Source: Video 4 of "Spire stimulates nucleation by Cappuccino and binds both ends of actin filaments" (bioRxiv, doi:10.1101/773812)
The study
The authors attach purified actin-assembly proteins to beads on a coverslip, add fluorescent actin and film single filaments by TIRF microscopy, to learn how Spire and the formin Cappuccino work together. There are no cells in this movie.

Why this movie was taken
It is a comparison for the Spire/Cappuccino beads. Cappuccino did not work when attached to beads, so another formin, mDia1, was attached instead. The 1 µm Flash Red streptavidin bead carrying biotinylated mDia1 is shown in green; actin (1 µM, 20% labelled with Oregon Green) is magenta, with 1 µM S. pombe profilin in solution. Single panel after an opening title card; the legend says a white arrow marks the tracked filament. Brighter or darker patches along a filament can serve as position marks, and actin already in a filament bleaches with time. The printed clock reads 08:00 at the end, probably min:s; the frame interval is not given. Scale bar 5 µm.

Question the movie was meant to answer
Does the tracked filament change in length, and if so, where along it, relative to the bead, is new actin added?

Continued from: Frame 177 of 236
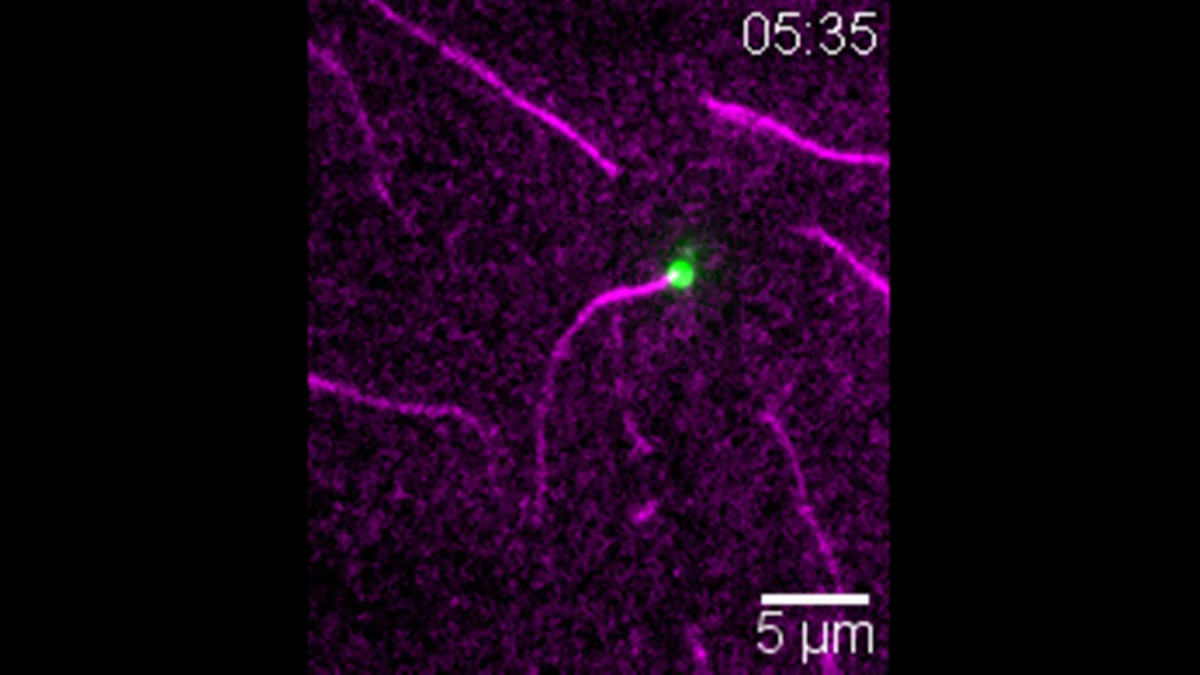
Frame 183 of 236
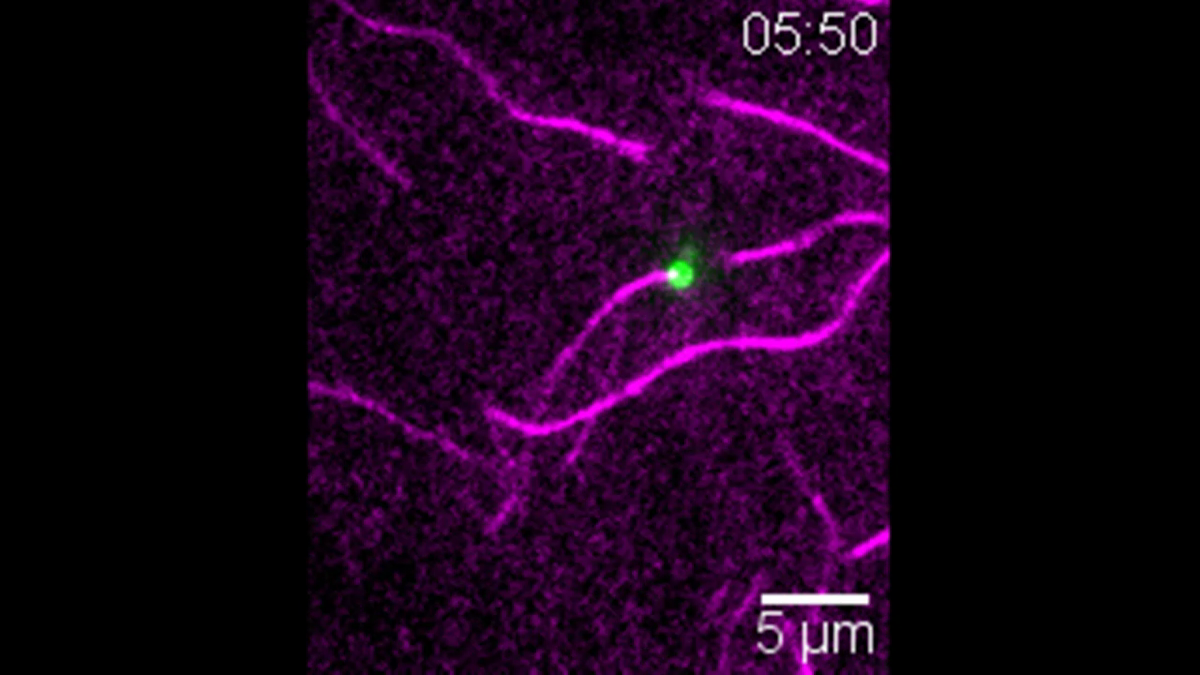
The mDia1 bead still holds the first filament by its inner end while longer actin moves around it. A bright filament comes in from the opposite side, and its tip advances about 7.5 µm between 05:40 and 05:45, then about 3 µm more by 05:50. The first step would need over 500 subunits per second, so this is sliding by flow or diffusion, not polymerisation. It could be the other arm of the filament that left the bead, folded into a hairpin outside the field. That filament's end swings from about 6 to 2 µm from the bead without visibly rebinding.

The first filament measures roughly 15–16 µm, but crossings obscure its outer part, so the gain from about 14.5 µm is uncertain.

The piece that probably broke from the lower filament swings beside the first one by 05:40 as a faint strand some 7 µm long. Its near end stops about 2–3 µm short of the bead, where the lower filament's end lay before, so it looks like a free fragment rather than a second filament held by mDia1. Its severed end should be able to grow if it is the barbed one. Too many filaments cross here for marks on the first one to be followed.

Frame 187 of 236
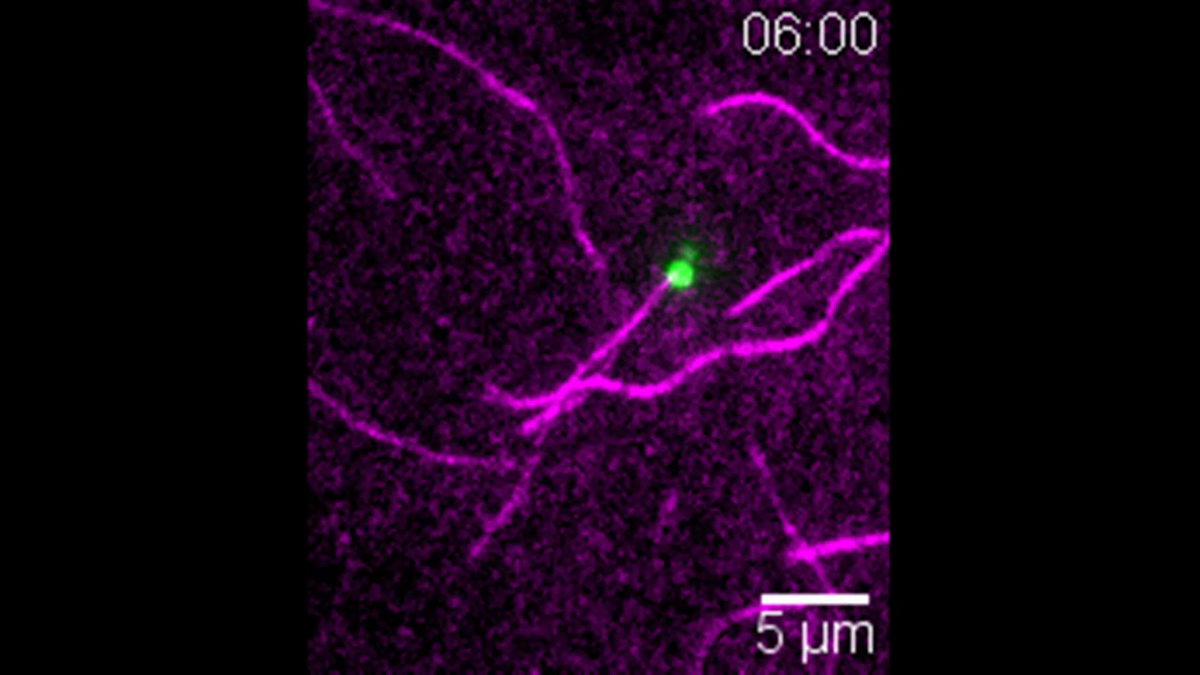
The mDia1 bead keeps its filament, which swings about its inner end from a bent path at 05:55, with the outer tip hooked, to a nearly straight one at 06:00. The fuller view gives about 16 µm, supporting my earlier 15–16 µm and continued elongation, but 10 s at the previous pace would add only about 0.4 µm, too little to resolve.

The fragment of the lower filament drifts with it, and by 06:00 lies almost along the first filament with its far end about 10 µm from the bead. No near end can be followed to the bead, so this overlap is not evidence of a second mDia1 attachment.

The long filament that slid in has stopped advancing, confirming transport rather than growth. It meets the filament that left the bead at the field's edge, which strengthens the hairpin idea without excluding a crossing. The released end drifts 2–3 µm from the bead without rebinding. The overlaps hide any marks on the first filament, so these 10 s add nothing on where subunits enter.

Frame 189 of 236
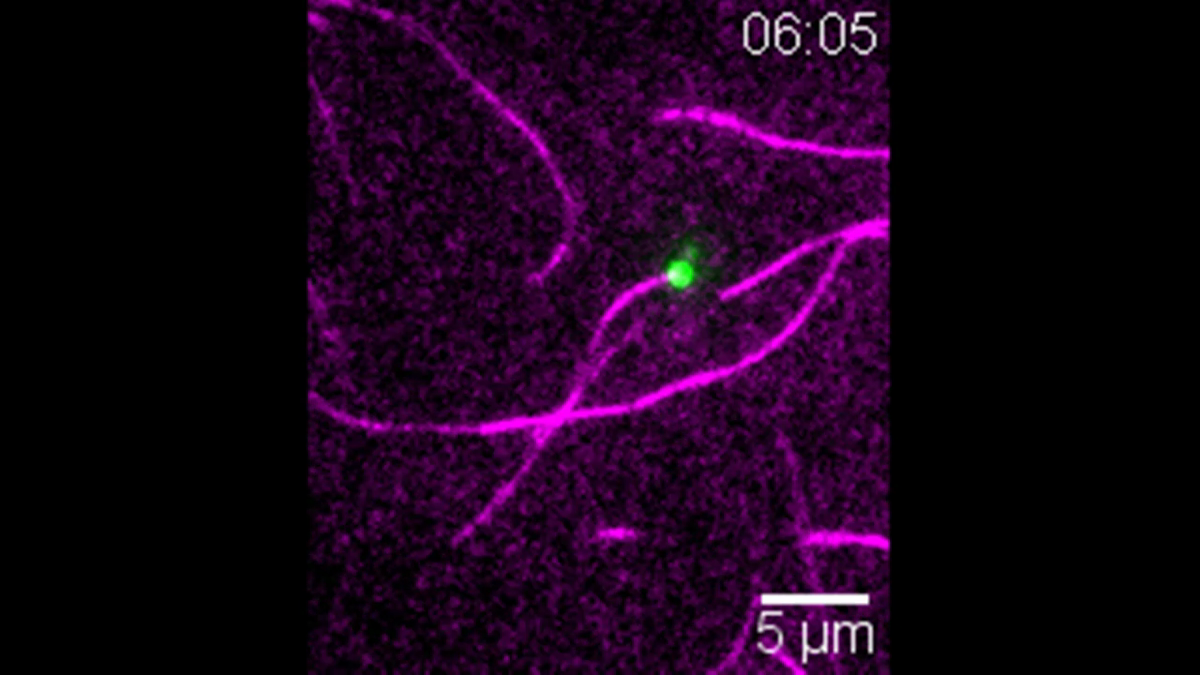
The mDia1 bead keeps its hold on the first filament, which now bows sharply just beyond the bead instead of running straight. Its length along the curve is still 16–17 µm, and 5 s at the earlier pace would add only about 0.2 µm. The bow could mean that actin pushed in at the bead against the crossing filament, but nearby unattached filaments change shape just as much, so thermal bending or flow is enough to explain it.

The bow separates the first filament from the fragment of the lower filament. The fragment's far end lies about 10 µm from the bead, and its visible part stops some 3 µm short. Pointing toward the bead is no proof of attachment, because the lower filament's end already lay in that place before it broke.

The long filament now appears to continue to the field's edge, but a brightness step suggests that it meets or overlaps a dimmer filament, probably the other half of the lower one, rather than growing; end-to-end annealing is possible. It also lies against the released filament for about 2 µm, so side-by-side overlap explains their meeting as well as my hairpin idea. The released end has not rebound.

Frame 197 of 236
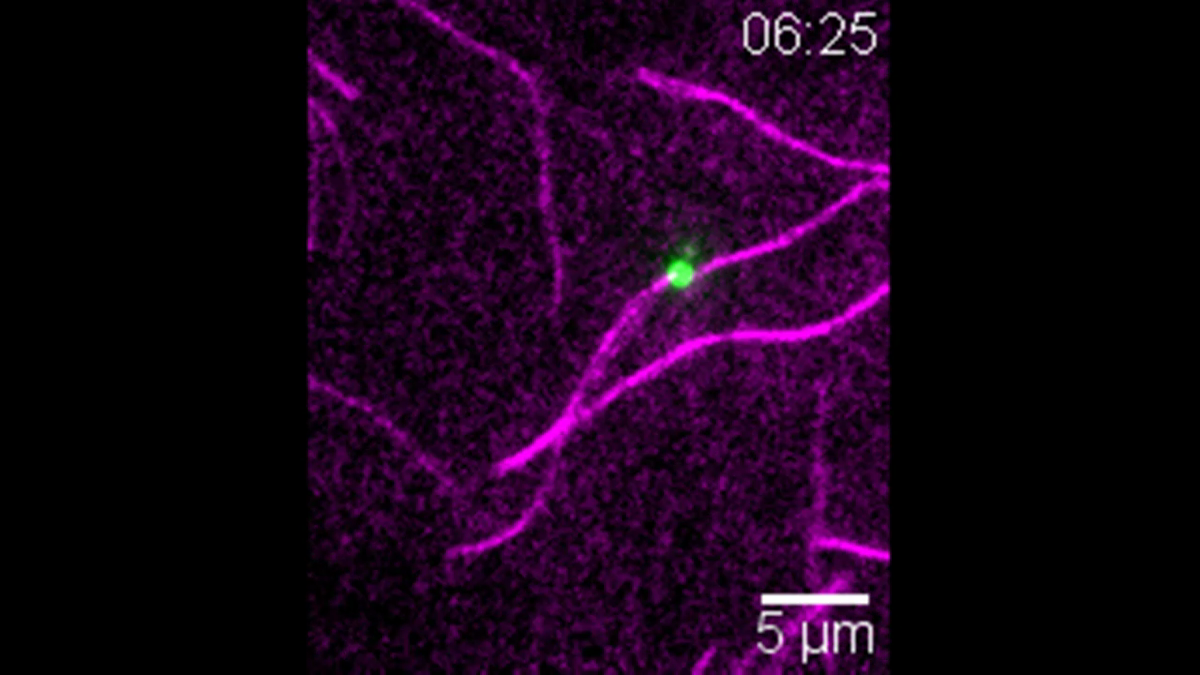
The mDia1 bead keeps its first filament, which still pivots and bends freely as it lengthens from 16–17 to about 17.5–18 µm. That gain is close to measuring error, but the rise from about 5 µm since 01:20 gives a steadier average near 15 subunits per second. This is sustained elongation, still no faster than the unattached lower filament was.

The released filament's end swings back to the bead at 06:10, slips just past its edge by 06:15–06:20 and touches it again by 06:25. A held barbed end should stay put, so this looks like thermal contact rather than mDia1 recapture, though brief binding is possible.

The long filament's bright tip comes away from the dimmer filament, leaving a gap of about 2 µm, so they had overlapped and my annealing suggestion is unsupported. It also parts by about 5 µm from the released filament at the field's edge, weakening my hairpin idea. The first filament's brightness varies too much from frame to frame here for marks to be followed.

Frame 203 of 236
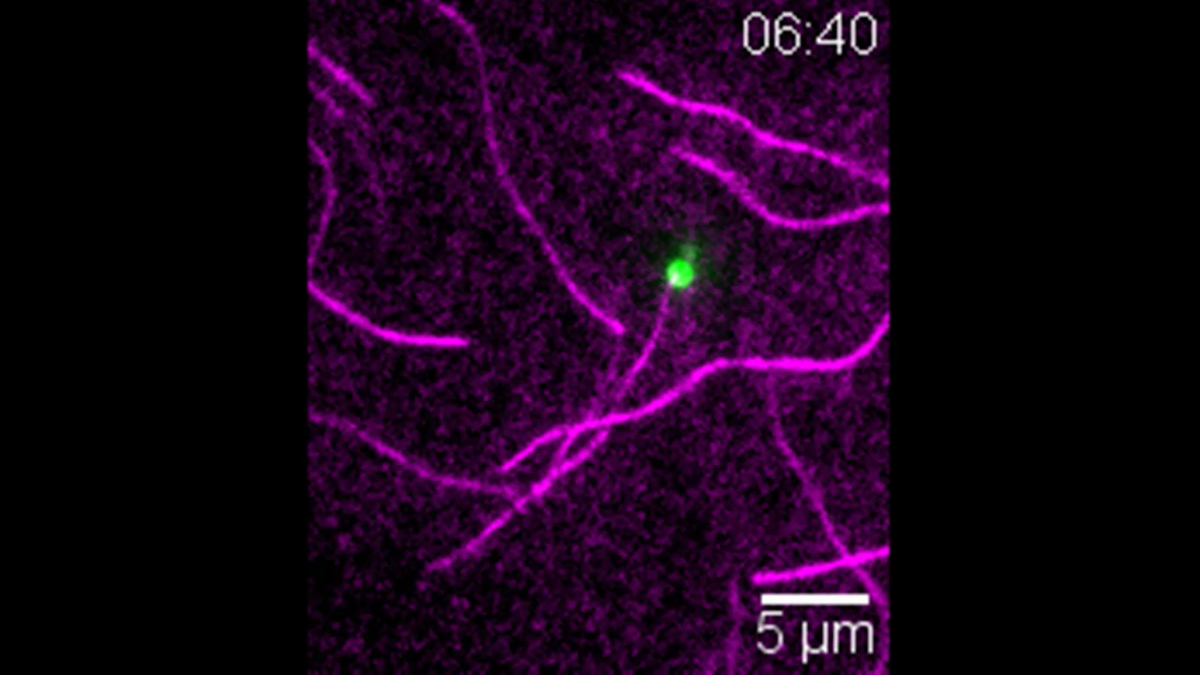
The mDia1 bead keeps only the first filament, whose inner end stays in place while its curved outer part straightens. It measures 18–19 µm; 15 s at the earlier pace would add only about 0.6 µm.

The released filament fails to rebind: its end leaves the bead by 06:30 and lies nearly 6 µm away by 06:40. This supports passing contact over mDia1 recapture. Its continued movement beside the fixed inner end of the first filament shows what a true attachment looks like.

The fragment of the lower filament separates into view at 06:30, with its near end more than 4 µm from the bead, so it is plainly not held there. The long filament entering from above is a different one, with a bright tip of its own at 06:40.

Another filament's tip enters from the side by about 5 µm in 5 s, too fast for polymerisation, so it slid. The first filament's inner part is dimmer than at 06:25, probably because it rose. A dim spot on it shifts slightly outward, from about 1.5 to 2 µm from the bead, a first sign here of older actin being carried away.

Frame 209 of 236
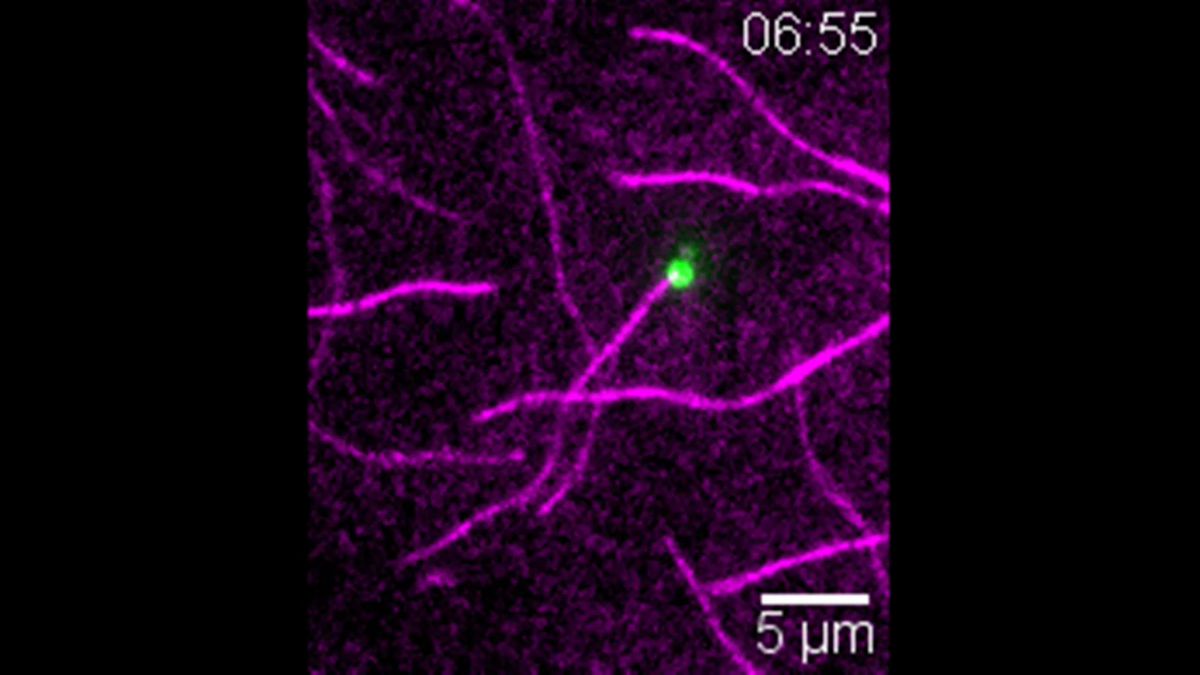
The mDia1 bead still holds the first filament, which pivots about its inner end as it straightens by 06:45, kinks at 06:50 and bends again by 06:55. With its outer part separated from its neighbour, I measure 19–20 µm, against 18–19 before. This fits continued growth at 15–20 subunits per second.

The long filament from above meets the first one about 5 µm from the bead by 06:55. The strand that continues beyond the crossing is probably the fragment of the lower filament, which was seen as a separate piece at 06:30, so their alignment is chance overlap.

The released filament stays 5–6 µm from the bead without rebinding. The lower bright filament overlaps a dim one at 06:45 and is clear of it by 06:55, so they crossed without annealing. The first filament's inner part brightens within seconds, more like settling into the TIRF layer than insertion. Yet the dim spot on it moves from about 2 to 3 µm from the bead in 15 s, near the pace of elongation. Movement of a mark along the filament, unlike overall brightness, can't easily be produced by height, so it favours insertion at the bead.

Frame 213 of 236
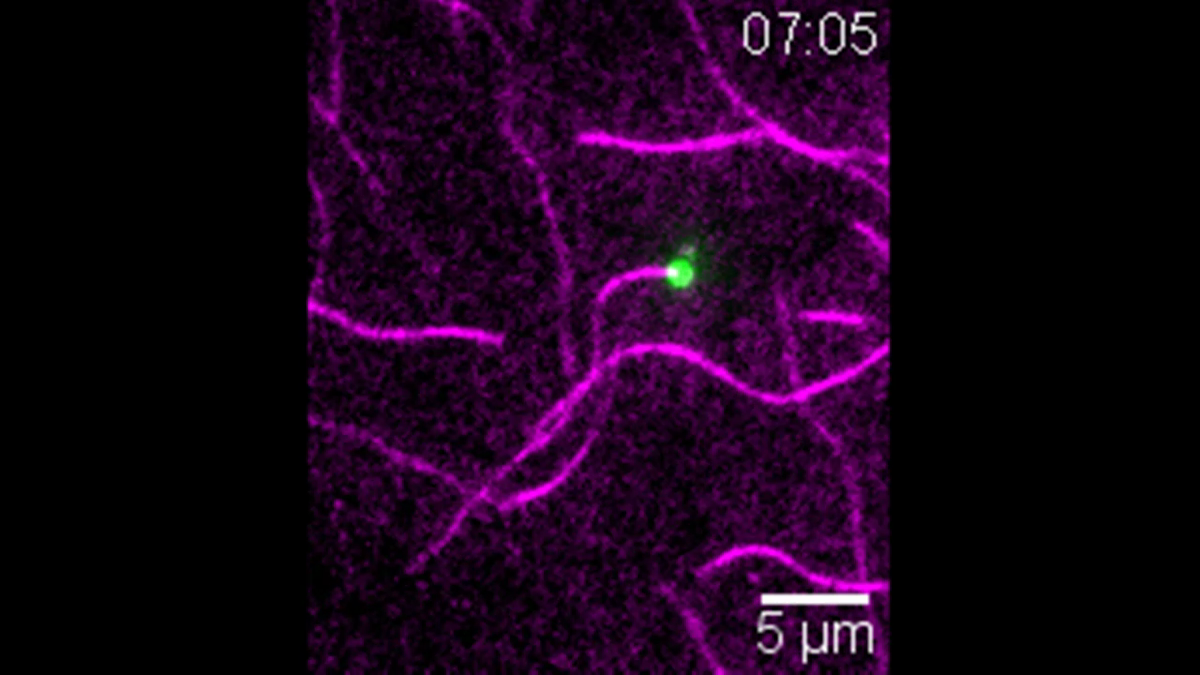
The mDia1 bead keeps hold of the first filament, whose segment next to the bead changes from straight at 06:55 to a sharp, nearly right-angle bend by 07:05. The outer tip stays about 18–19 µm from the bead, so actin inserted at the bead could have added slack and buckled the inner part. But the unattached lower filament arches by about 2 µm over the same 10 s, so flow or thermal motion is enough to explain the bend. The first filament measures roughly 20 µm, against 19–20 before. Growth at the earlier pace would add only 0.4 µm, and the outer part now overlaps the lower filament, so the gain is within error.

The released filament's end moves farther off, to nearly 8 µm, without rebinding. The lower filament's fragment now lies clear of both the first filament and the one from above, and its far end is bright, as a growing barbed end would be. A piece of nearly 3 µm appears beyond the bead within 5 s. Polymerising it would take over 200 subunits per second, so existing actin probably settled into the TIRF layer.

The first filament now has a bright inner stretch of about 4 µm that ends sharply, a border that can serve as a mark.

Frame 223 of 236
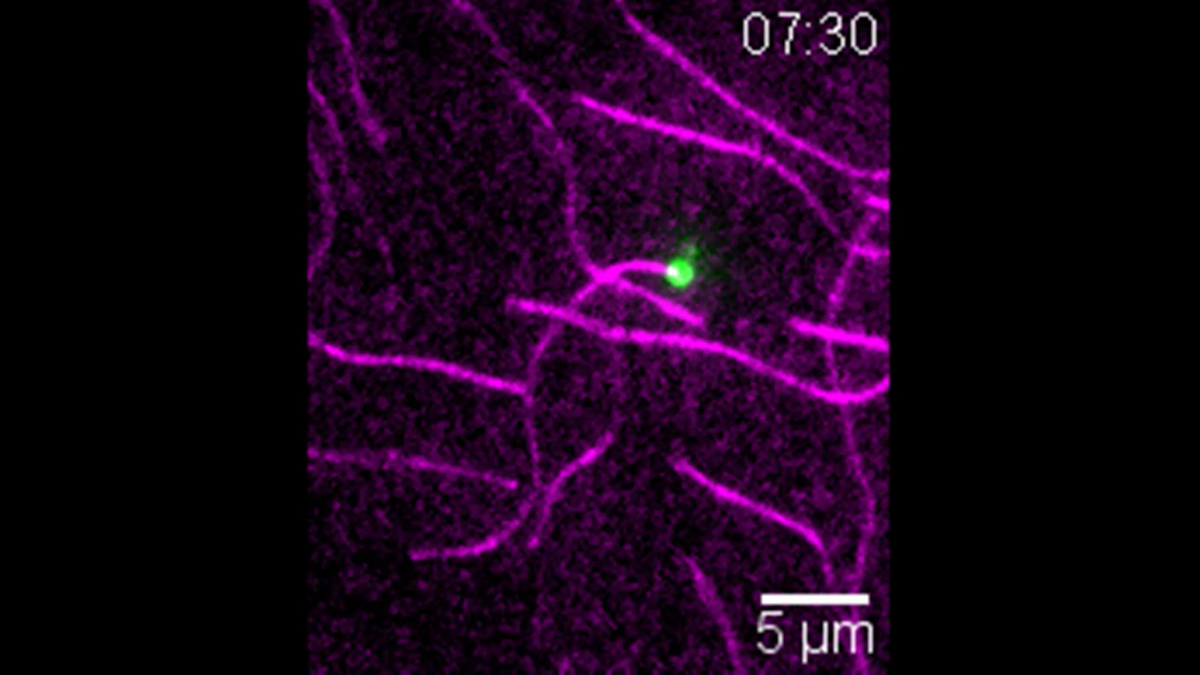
The mDia1 bead still holds the first filament, which has probably kept elongating: I trace about 21–22 µm along its curve, against about 20 at 07:05. At 15–20 subunits per second, 25 s would add 1–1.4 µm. The lower filament has swung clear, improving the trace, but the fragment crosses near the outer tip and leaves some doubt there. The sharp bend beside the bead relaxes into an arc by 07:20, as expected of thermal motion or flow, so it offers no evidence for insertion at the bead.

The border of the bright inner stretch does. It moves outward from about 4 to 5.5 µm from the bead, step by step, by about as much as the filament lengthens. The dim, older actin is thus pushed away while brighter, less bleached actin fills in next to the bead, as expected if mDia1 holds the barbed end and adds subunits there.

The filament from above crosses the first one and by 07:30 ends about 2 µm from the bead without touching it. The released filament's end drifts to about 9.5 µm away. The piece beyond the bead vanishes by 07:10 and a similar one returns longer by 07:25, which fits actin moving through the TIRF layer.

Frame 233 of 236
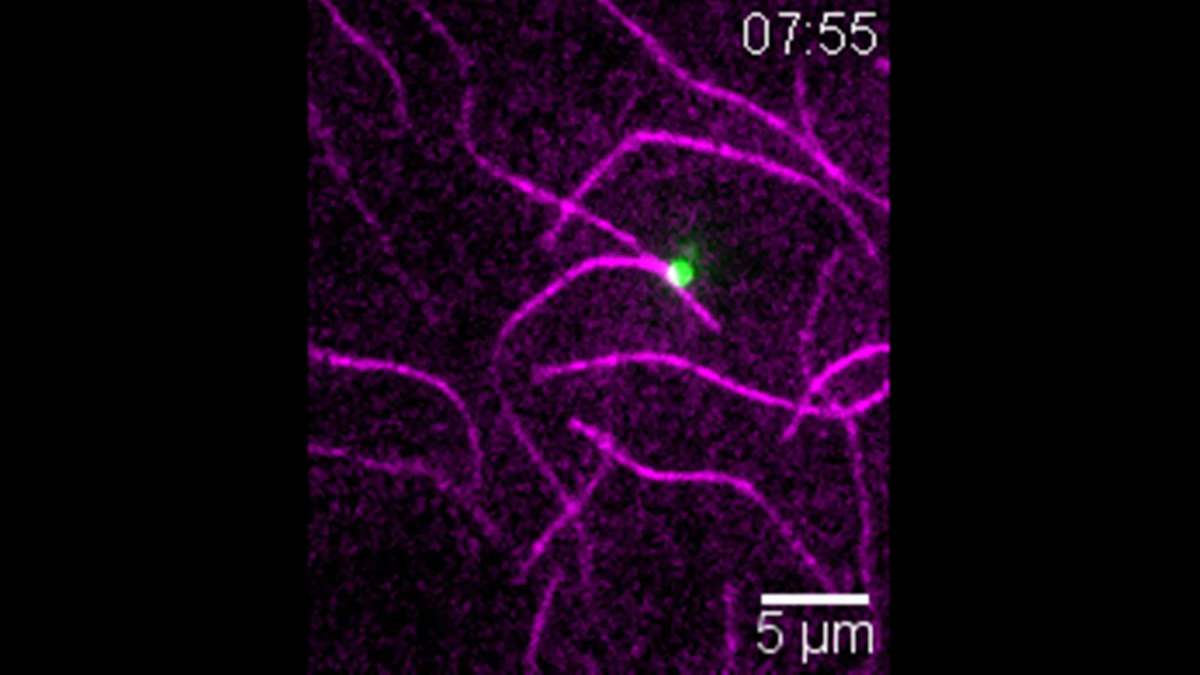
The mDia1 bead still holds the first filament, whose inner end stays fixed while its path changes from a tight turn to a broad arc. I trace 22–23 µm, against 21–22 at 07:30. This fits 15–20 subunits per second, but a crossing filament leaves the outer tip uncertain.

The filament from above swings its end across the bead by 07:40, pulls clear by 07:50 and lies against it again at 07:55, projecting about 3 µm beyond. Its sliding and swinging end argues against a held barbed end, so the strand seeming to pass through the bead is probably just overlap.

The first filament is brightest over its inner 6–7 µm and two to three times dimmer outside. The border has moved outward by about another micrometre since 07:30, in step with the gain in length, and the bright stretch has grown steadily for almost a minute rather than switching on at once. That is what unbleached actin added at the bead would produce, while the outer tip shows no bright cap of new actin. Height changes and the crossing filament blur the last position, so the evidence is good rather than conclusive.

